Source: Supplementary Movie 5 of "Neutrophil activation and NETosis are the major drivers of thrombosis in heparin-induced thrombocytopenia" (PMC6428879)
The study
HIT is an immune reaction to the anticoagulant heparin, in which antibodies bind complexes of heparin and platelet factor 4 (PF4). The authors study how these immune complexes act on blood cells, using patient samples, mice and human blood perfused through microfluidic channels.

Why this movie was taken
To look at neutrophils without added platelets. Human neutrophils were purified, resuspended in autologous plasma, incubated with heparin and KKO (a HIT-like monoclonal antibody) at 37 °C for 1.5 h, then perfused through a P-selectin-coated microchannel at 67 dyne/cm² and 37 °C for up to 30 min. Single panel, fluorescence microscopy, labelled "DNA, Purified neutrophils". Green is the DNA signal, most likely Sytox green, used here to stain extracellular DNA; cells themselves are not separately marked. The antibody (KKO rather than patient IgG) and the dye are inferred from the text. No clock or scale bar is visible in the frames supplied; frame interval and flow direction are not stated.

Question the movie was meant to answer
Does the DNA signal in the channel change during perfusion of treated purified neutrophils, and if so how and where?

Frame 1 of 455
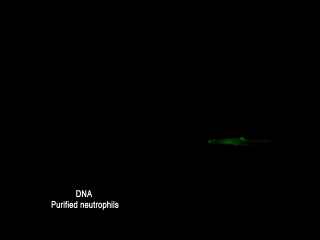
Neutrophils in this channel meet two signals that occur together in HIT. KKO bound to PF4-heparin complexes can engage their Fc receptor FcγRIIA, and P-selectin on the wall, standing in for activated endothelium or platelets, captures them through PSGL-1. In other work, strong activation leads neutrophils to decondense their chromatin and expel it as neutrophil extracellular traps (NETs), webs of DNA, histones and granule proteins that catch microbes but also promote thrombosis. With no platelets added, any PF4 probably comes from the plasma or residual platelets. The experiment asks whether these neutrophils release DNA under high shear, and what becomes of it.

One DNA deposit is already present and holding against the flow. It is drawn into a spindle, with a bright compact spot at one end, a diffuse body and fine strands tapering from the other, as expected of decondensed chromatin anchored to the wall and combed out by shear. The taper suggests that flow runs from the spot toward the strands, though this is a guess. The DNA is probably a NET, but a lysed cell could look similar without histone or elastase staining. Elsewhere almost no DNA is exposed; intact neutrophils could still be there, since Sytox does not enter them.

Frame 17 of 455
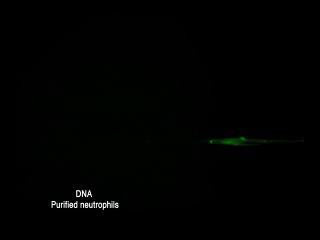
The DNA deposit withstands the shear almost unchanged, so its attachments carry the drag without the chromatin visibly tearing. The body and trailing strands keep their shape, while the compact spot shifts only slightly toward the strands, as if the upstream attachment were yielding a little. The strands look clearer than at the start, but that gain comes within the first few frames and then levels off, so it is not good evidence of new DNA release.

A correction to the first note: the compact spot is probably not the end of the deposit, because a very faint thread extends beyond it. Further along that line, a dim speck of DNA creeps toward the deposit, fading as it goes. Such slow travel suggests material slipping along the wall or held by a thin tether, rather than carried freely in the stream. Its direction modestly supports flow from spot to strands, though recoil of a stretched thread could also pull it that way.

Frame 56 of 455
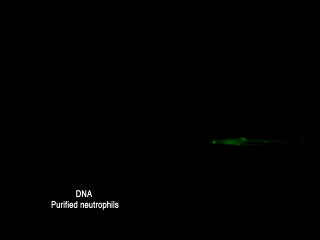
The DNA deposit stays anchored, and its bright spot settles into a new position. The spot creeps a short way further toward the body until about frame 37, then stops, while the broad part and the small knob on its flank hardly move. The chromatin between them has therefore shortened slightly instead of the whole deposit sliding. The body must have wall attachments of its own, so the spot is probably not the main anchor as I implied earlier. Flow may have pushed a loosely held clump until its neighbours took up the load, or a stretched thread may have recoiled after losing tension.

The faint speck beyond the spot is no longer detectable, and it could have detached, thinned out or left focus. The strands look dimmer in the last frame, but the whole image darkens abruptly, so this is not evidence of DNA loss. No new DNA deposit appears, so no further release is visible here yet.

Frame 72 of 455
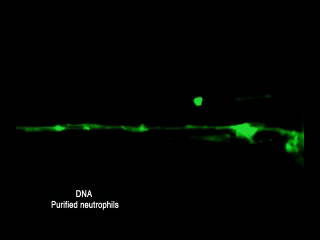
The neutrophil DNA now forms a long cable lying along the same axis as the earlier strands, with dense knots strung along it, one large mass and a looped tangle at its downstream end, if flow runs as guessed. This replaces the spindle all at once, with no intermediate growth, so the movie has probably cut to another field or a later time; it does not show the spindle becoming the cable. The knots may be chromatin from several neutrophils joined end to end, or one network bunched where it grips the wall. The cable holds its position under shear, and its brief dimming affects the whole image.

Beside it, a compact body first shows lobes in a V, like a neutrophil nucleus, then fills into a rounded shape at similar brightness. Dye entry implies a leaky membrane. Lobe loss and chromatin swelling precede NET release in other work, but rotation, focus change or simple necrosis could explain this too.

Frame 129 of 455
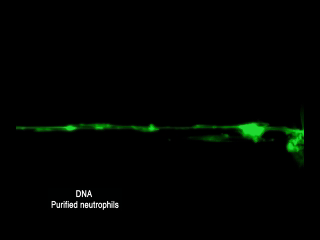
The flow now removes one DNA-positive body while the main cable holds on but creeps downstream. The body beside the cable loses its rounded shape, becomes lobed again, moves downstream and nearly stalls, while the faint strand ahead of it advances in step. By frame 102 it has let go, drawn out and dimmed, with the strand curled ahead of it. By frame 105 a single band of DNA has reached the downstream edge of the view, almost a fifth of the view further on, and after one last dim streak nothing is left by frame 111. Shear probably deformed a leaky, loosely held nucleus or chromatin clump until its adhesions failed and the stream carried it off; the joint movement and loss suggest that the strand was tethered to it. The return of lobes means the earlier rounding was probably rotation or deformation, not lasting chromatin swelling. The exit strengthens the guessed flow direction.

The cable's knots and large mass slide slowly the same way, the upstream knots slightly more, while the downstream tangle and the side strand hardly move. The cable therefore probably slips over weak attachments and bunches toward a firmer downstream anchor, rather than growing by new DNA release.

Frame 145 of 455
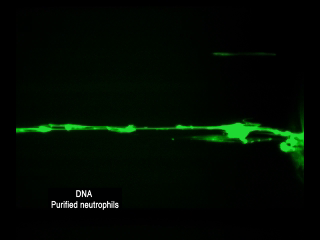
The neutrophil DNA cable creeps slightly further downstream until frame 141, then is found at frame 142 with its knots well upstream, the large mass about half as far and the end tangle least, while the side strand and nearby speck barely move. Taken at face value, this would be an elastic chromatin network suddenly stretched or recoiling. However, the knots now lie upstream even of where they stood when the cable first appeared, in the same graded pattern as the earlier creep, which is where running that creep backwards would put them. The step also comes with an abrupt brightening. The simplest reading is that images from an earlier moment have been cut in here, so the jump is not good evidence of elasticity. The earlier bunching still looks like slow slip of weakly held chromatin toward a firmer hold at the tangle.

A separate thin DNA strand appears parallel to the cable and advances only slightly by frame 145, so it is probably tethered, but loosely. Because brightness rises everywhere and the moment has probably changed, its appearance and the thicker-looking cable are not evidence of new NET release.

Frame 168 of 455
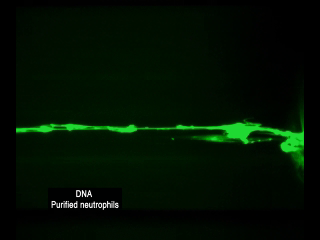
The flow strips away the thin DNA strand that lay parallel to the cable, while the cable itself holds. The strand creeps steadily downstream at nearly constant length, so it slides as a whole instead of stretching. By frame 157 it has dimmed to less than half although the cable is slightly brighter, and a second, faint, bent thread has appeared beside it, reaching further downstream. Part of the strand may have lifted out of focus or worked loose, or another free thread may be passing. By frame 160 both are gone, although the cable is as bright as when the strand was clearest, so whole-image dimming does not explain the loss. Its last attachments probably slipped and then failed, and its direction again favours the guessed flow.

The cable's knots shift only slightly downstream, and the gap in the end tangle narrows and stays that way, perhaps as the loop tightens, although saturated signal could hide it. The thicker network is therefore better anchored than single strands, probably through more wall contacts. No new DNA release is visible; here the exposed DNA decreases by detachment.

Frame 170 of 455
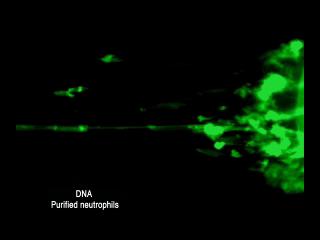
The neutrophil DNA now forms a broad network at the downstream end of the cable. Dense clumps joined by hazy webs fan out on both sides of the end tangle, and smaller deposits sit farther upstream. The network appears in one step, so how it was built is not shown. Just before, frame 169 returns for a moment to the cable as it stood at frame 141, knot for knot. This supports the idea that the images since frame 142 came from another, probably earlier, moment, and it shows that the movie does not run strictly in order. The cable looks dimmer than at frame 168 while the new clumps saturate, so a brighter exposure does not explain the network.

The neutrophils may have released NETs there, or existing nets may have caught drifting DNA and leaky cells; Sytox cannot separate these or exclude necrosis. Either way, abundant DNA can collect without added platelets, though residual ones are not excluded.

A cable persists with what seem to be the same large mass and knots. All of them lie farther upstream, about a tenth of the view for the mass and more for the knot behind it. A shift of the view could account for the shared part and would also bring into sight dense DNA that lay past the downstream edge. The extra spread between knot and mass would fit a longer, less bunched cable, but with the order of events uncertain it cannot be read as renewed stretching. Short tails pointing into the network modestly favour the guessed flow direction.

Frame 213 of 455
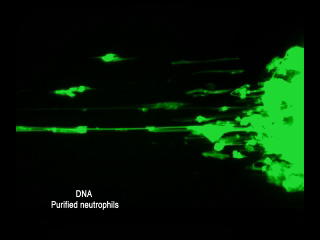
The neutrophil DNA at the end of the cable now forms a nearly continuous mass that holds its position under shear. Between frames 170 and 177 the open spaces among the clumps fill in, leaving two small gaps, while nearby deposits stay in place. Most of the filling comes at frame 173, together with a brightening of about two fifths along the cable as well, and focus in the mass changes over the same steps. Saturation, focus or a cut in time could therefore explain it, and the haziness I described last time was probably partly blur. If some of the filling is real, the network may have trapped more DNA and leaky cells, or resident neutrophils may have released more; neither process is seen directly.

The mass then barely changes until about frame 199. The later brightening affects every deposit and the background, so the closing gaps and newly visible parallel threads are not evidence of fresh NET release. Those threads do show chromatin aligned with flow. Loose material below the cable creeps slightly downstream past stationary neighbours, suggesting that weaker attachments still slip while the mass holds.

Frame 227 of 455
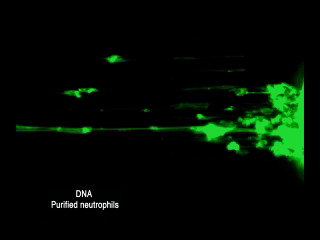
The neutrophil DNA mass holds until frame 220, then is found reorganised, with its outer lobes lost from both flanks and dense material packed behind a smooth, curved edge downstream. The change comes in one step with overall dimming, so this is probably another cut in time. Dimming alone cannot explain it, because faint threads beside the cable remain visible while the saturated lobes are gone. Shear probably stripped the lobes away or folded them into the downstream mass. The soft glow at its edge suggests chromatin piled out of focus, though glare could contribute; growth by new NET release is not shown.

The cable and its tangle persist, while a hazy patch and several small deposits lie farther downstream relative to the tangle, as expected if weakly held DNA slips past a firmer anchor. By contrast, the blur and later shift move all deposits equally, so they reflect movement of the view or channel, not DNA sliding.

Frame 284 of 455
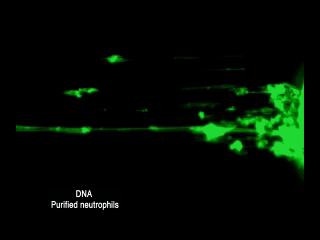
The anchored DNA network and its cable hold under shear, while weakly attached material around them keeps slipping. The cable knots, end tangle and upstream deposits stay in register, so the network is bearing its load without visible stretching. By contrast, the hazy DNA patch creeps downstream. The compact body beside the tangle moves slowly the same way, then advances faster after frame 275 as its domed outline becomes lobed. A smaller body on the tangle's other side pivots upright with only slight displacement, suggesting that a remaining attachment acts as a hinge. These are probably leaky cells, nuclei or chromatin clumps turning as adhesions peel, though the lobes alone do not identify a neutrophil nucleus.

The blur at frame 246 is temporary defocus, and the network returns nearly unchanged, with no clear new NET release or trapping. The dense mass continues past the edge of view, so the smooth downstream edge I described may not be its true boundary.

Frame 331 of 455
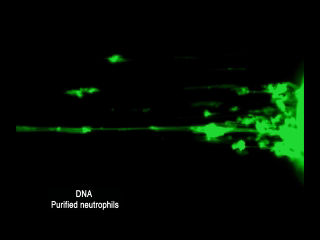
The anchored DNA network keeps bearing the flow, with cable knots and tangle in place, while weakly held material around it continues to slip downstream. The hazy patch moves most, and an upstream speck advances. The small body I described as hinged now moves too and draws out a short downstream tail, so that attachment was probably yielding. The lobed body advances only slightly as its lobes separate more clearly. A fine thread now visible between it and the network suggests a chromatin link, though one that could have been present earlier.

The saturated band at the downstream edge seems to spread upstream over part of the open mesh between about frames 323 and 331. It widens most at frame 325, just as the whole view loses focus, narrows again as focus partly returns, and stays wider while focus remains softer. Blur therefore probably accounts for most of this, and it is not good evidence of trapping or NET release. A much slower widening of the band before then, barely detectable, may be dense chromatin settling or swelling there.

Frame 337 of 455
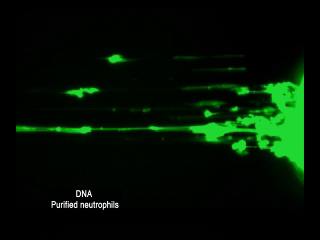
The neutrophil DNA network holds its arrangement over this short interval, with no convincing new release, trapping or detachment. The cable's knots, the end tangle, the lobed body and the upstream deposits all stay in place. The mesh seems to fill in, but the background and every deposit brighten together, mostly by frame 334, so saturation hides the gaps and this is not evidence of added chromatin.

The brighter signal does show that exposed DNA reaches further than the dim frames suggested. Long, thin threads lie parallel to the cable, and a very faint one passes through the small upstream specks, which may therefore be knots on a shared strand rather than separate deposits. The spindle-shaped deposit farther out now has faint tails on both sides, so it too probably sits on a strand aligned by shear. Such fine links could let distant deposits share load, though the threads may have been there all along.

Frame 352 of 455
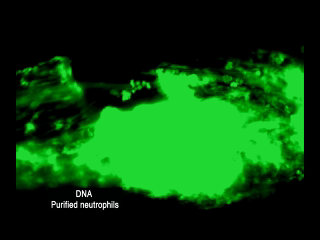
The neutrophil DNA now forms a massive aggregate with fibrous, clumped material at both ends, far larger than anything exposed before. Up to frame 349 the cable, end tangle and threads hold almost still; then all of these landmarks are gone by frame 352. The movie has therefore probably cut to a later time or another field, and it does not show the aggregate growing. It could be the dense mass that earlier ran past the edge of view, now brought into frame, or the product of continued NET release and trapping of drifting DNA.

Saturation hides the interior, but brighter exposure alone cannot explain such a different shape. Small rounded bodies cluster beside the mass and in the mesh downstream, probably leaky cells, nuclei or chromatin clumps held in the web. Upstream fibres run obliquely rather than parallel, so the bulk may be deflecting flow locally. Extensive DNA accumulation thus occurs without added platelets, though how much is NET rather than lysed cells remains unresolved.

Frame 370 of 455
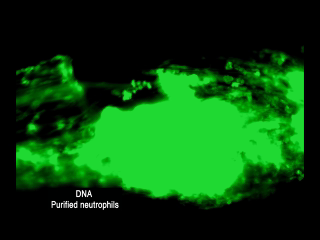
The huge DNA aggregate withstands the shear with its saturated outline unchanged, so its many attachments and internal links carry the load as one body. Only its more open margins yield. Upstream, small knots in the fibres creep a short way toward the mass, which does not move, so this is local slip or compaction of the web against a firm obstacle rather than a shift of the view. The direction again fits the guessed flow.

Downstream, most rounded bodies stay trapped in the mesh, although one bright body edges slightly away from the mass. The mesh becomes a little darker and more clearly defined, and the dense material beyond it loses some of its edge, leaving small dark gaps. Loosely held chromatin may be thinning or shifting along the flow there, but a gradual focus change could contribute, and no piece is seen leaving. No new NET release or capture is evident, and saturation could hide either inside the mass.

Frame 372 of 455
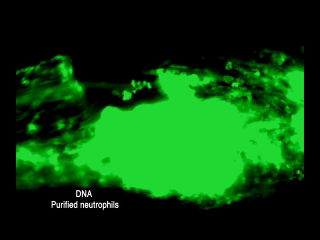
The DNA aggregate and its open margins hold still over these two frames, with no new release, capture or detachment. The upstream knots that had been creeping toward the mass, and the rounded bodies caught in the downstream mesh, keep their places; slow slip may simply be too small to see in so short a time.

A brightening at frame 371 affects the whole image and is gone by frame 372, so it is not a pulse of NET release. It does reveal faint, straight threads crossing the dark gap between the upstream fibres and the mass, and others running along its flank. These are probably thin chromatin strands under tension that link the fibres to the mass and could share its load. Because the mesh also looks fuller at that moment, the darkening I described last time may owe more to exposure than to thinning chromatin.

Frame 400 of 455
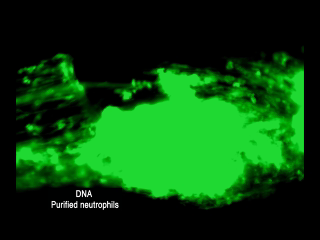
The DNA aggregate keeps carrying the load as one piece, with its outline and the upstream knots nearly fixed, while small rearrangements continue in its downstream mesh. A compact DNA-positive body becomes obvious there by frame 386, where a fainter upright streak lay before, then creeps slightly downstream while most neighbouring bodies scarcely move. It could be a leaky cell or chromatin clump turning on a loosening attachment, or one newly caught. Because it stands out just as focus changes, and no arrival is seen, it is not firm evidence of capture or NET release. The dense material farther along also draws back a little downstream, probably by slipping, though focus may add to this.

At frame 386 the mesh blurs while the upstream fibres sharpen, so these parts of the network probably lie at different heights, and the web likely projects into the flow. The thread bridging the upstream gap is now steadily visible, which supports a lasting chromatin link, although sharper focus probably reveals it.

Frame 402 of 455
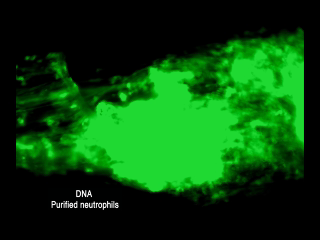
The DNA aggregate has gained dense material on its downstream side while giving up some along its other edges. The mass, its knob and the bent upstream fibres are all recognisable, slightly displaced, so this is probably the same site after a cut in time. Large saturated clumps now fill the mesh where separate rounded bodies sat at frame 400, and haze extends farther out on that flank. Brighter exposure alone cannot explain this, because the mass's lower downstream corner and the dense arm beside it have lost saturation over the same step.

The web probably trapped drifting DNA and leaky cells, perhaps helped by slower flow in the lee of the mass. Local NET release, or shear folding material from one part to another, is also possible, and a focus change could add to it. No arrival is seen.

Upstream, the single bridging thread has given way to a broader fan of strands running to the knob, suggesting that chromatin links across the gap have multiplied or been rearranged.

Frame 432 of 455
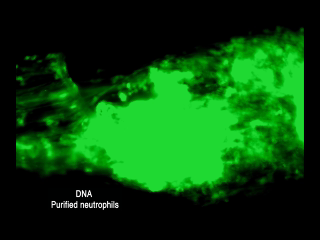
The DNA aggregate now behaves as a settled, load-bearing body. The main mass, its knob, the fan of bridging strands and the bent upstream fibres all keep their places throughout, and the downstream clumps that appeared at frame 402 stay too. That material is therefore firmly held, whether it was trapped, released locally or folded there, and not debris passing through.

Only the loosest material seems to yield. Along the outer downstream fringe, faint tufts of DNA appear to creep gradually downstream while the clumps beneath them stay still, as expected where few links hold chromatin that is exposed to faster flow. The saturated clumps also lose a little brightness, opening small dark spots, and the beads beside the knob separate more clearly. Slight dimming or a small focus change could explain both, so they are not good evidence of DNA loss. No new NET release, capture or detachment is visible, although saturation would hide changes inside the mass.

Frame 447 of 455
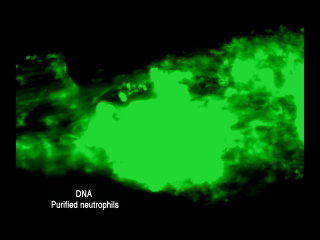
The DNA aggregate and its links stay in place, with no convincing new release, capture or detachment. What changes most is which depth of the web is in focus. The upstream fibres and the mass's lower fringe blur until about frame 439, while the beads beside the knob and a granular cluster in the downstream mesh sharpen. The fibres then partly recover in their original positions, so the chromatin was not stripped away and rebuilt.

This opposite response, also seen around frame 386, strengthens the idea that the network has real depth and projects into the flow. The beads and granules are probably leaky cells, nuclear fragments or chromatin clumps held at another height from the fibres.

The pits that close on the mass's upstream shoulder are probably filled by blur and saturation, not by new DNA. The tufts along the outer downstream fringe appear to move on slightly downstream while the mass and clumps beneath them do not, which fits the earlier creep, though the focus change makes this interval alone a weak test.

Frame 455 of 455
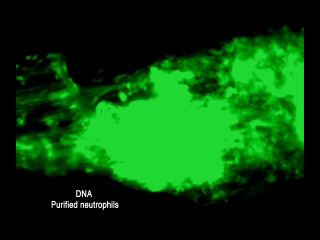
The DNA aggregate ends the movie still anchored under shear, with its outline, bridging strands and upstream fibres in place and no convincing release, capture or detachment. The focal plane moves back by frame 450 and then holds. The upstream fibres sharpen and the pits in the mass's upstream shoulder reopen, supporting my view that blur and saturation had filled them. Most beads beside the knob and the downstream granular cluster lose their definition in the same step, so they have probably gone out of focus and not been washed away, leaving one bright bead clearly visible. With focus back where it was at frame 432, the tufts of the outer downstream fringe lie up to about one per cent of the view farther downstream while the mass has not moved, so the loosest chromatin really is creeping.

Overall, exposed DNA is shown first as a single tethered deposit, then as cables and finally as a large, cross-linked mass that stays put while single strands are lost to flow, without added platelets. Treated neutrophils probably supply it as NETs, but lysed cells, residual platelets and cuts between sites or times remain possible, and the images are probably not all in order of time. Without an untreated control, this movie alone cannot assign the accumulation to KKO.

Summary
Neutrophils treated with heparin and KKO probably supplied chromatin that anchored in the P-selectin channel and was drawn out and cross-linked under shear. The release step was never seen. At frame 1 one tethered DNA spindle was exposed, and it held through frame 65. From frame 66 there was a knotted cable parallel to it, which crept downstream and bunched toward a firmer hold while flow carried off a compact body by frame 111. Frames 142–168 show the same cable less bunched and were probably filmed earlier; in them flow removed a thin parallel strand by frame 160. From frame 170 clumps and webs surrounded the cable's downstream end. This network was rearranged by frame 227, and loose pieces still slipped past it through frame 351. By frame 352 a massive aggregate dominated the view. Downstream clumps appeared at frame 402, and the mass was still anchored at frame 455, with only its loosest fringe creeping. The largest changes came in single steps, probably cuts or shifts of view, and saturation hides the interior. Flow direction is inferred from slipping and departing material.

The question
Partly answered. Exposed DNA is far more abundant late in the movie than at its start: one deposit (frames 1–65), a cable (frames 66–169), a network (frames 170–351) and a large aggregate (frames 352–455). It lies along the inferred flow axis, gathers around the cable's downstream end, and later gains material beside and downstream of the mass (frame 402). The change in form and area is too large for brightness alone, although exposure and focus vary. The rate and continuity of growth stay unknown, because every large increase comes at a jump and frame 169 repeats the state at frame 141, so the footage is not strictly in order. Supplementary Movie 6, labelled purified neutrophils + KKO, appears to show the same aggregate in mirror image with matching late jumps. Cell-sized bodies, probably neutrophils, lie throughout it, which supports KKO as the antibody and cells as part of the mass. The movie does not separate NET release from lysis or trapping of drifting DNA, exclude residual platelets, or, without an untreated control, attribute the accumulation to KKO; in other work P-selectin alone, at sufficient concentration, induced NETs from human neutrophils (PMC10568494).

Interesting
1. The cable may compact by slipping. Over frames 66–141 its upstream knots crept downstream about twice as far as its large mass, while the end tangle stayed put. The apparent recoil at frame 142 is probably out-of-order footage, so elasticity is untested. Confidence is moderate for slip. Continuous timed imaging through steps of flow would show whether the knots move back when drag falls.

2. Connectivity may decide survival. A lone strand and a compact body were lost (frames 102–111 and 157–160), while thicker networks held. Confidence is moderate. In other work, complexes of NETs with PF4 and HIT antibody are protected from nuclease digestion (PMC12436214), so cross-linking by PF4 and antibody is a plausible cause here. Comparing detachment under rising shear with PF4 depleted or KKO replaced by control antibody would test it.

3. The aggregate may reshape local flow and trap cells. Upstream fibres run obliquely, rounded bodies sit in its web, and parts focus at different depths (frames 352–455). Confidence is moderate for depth, low for trapping. Confocal imaging with tracer beads, prelabelled neutrophils, and citrullinated histone and elastase staining would separate flow deflection, capture and local NET release.

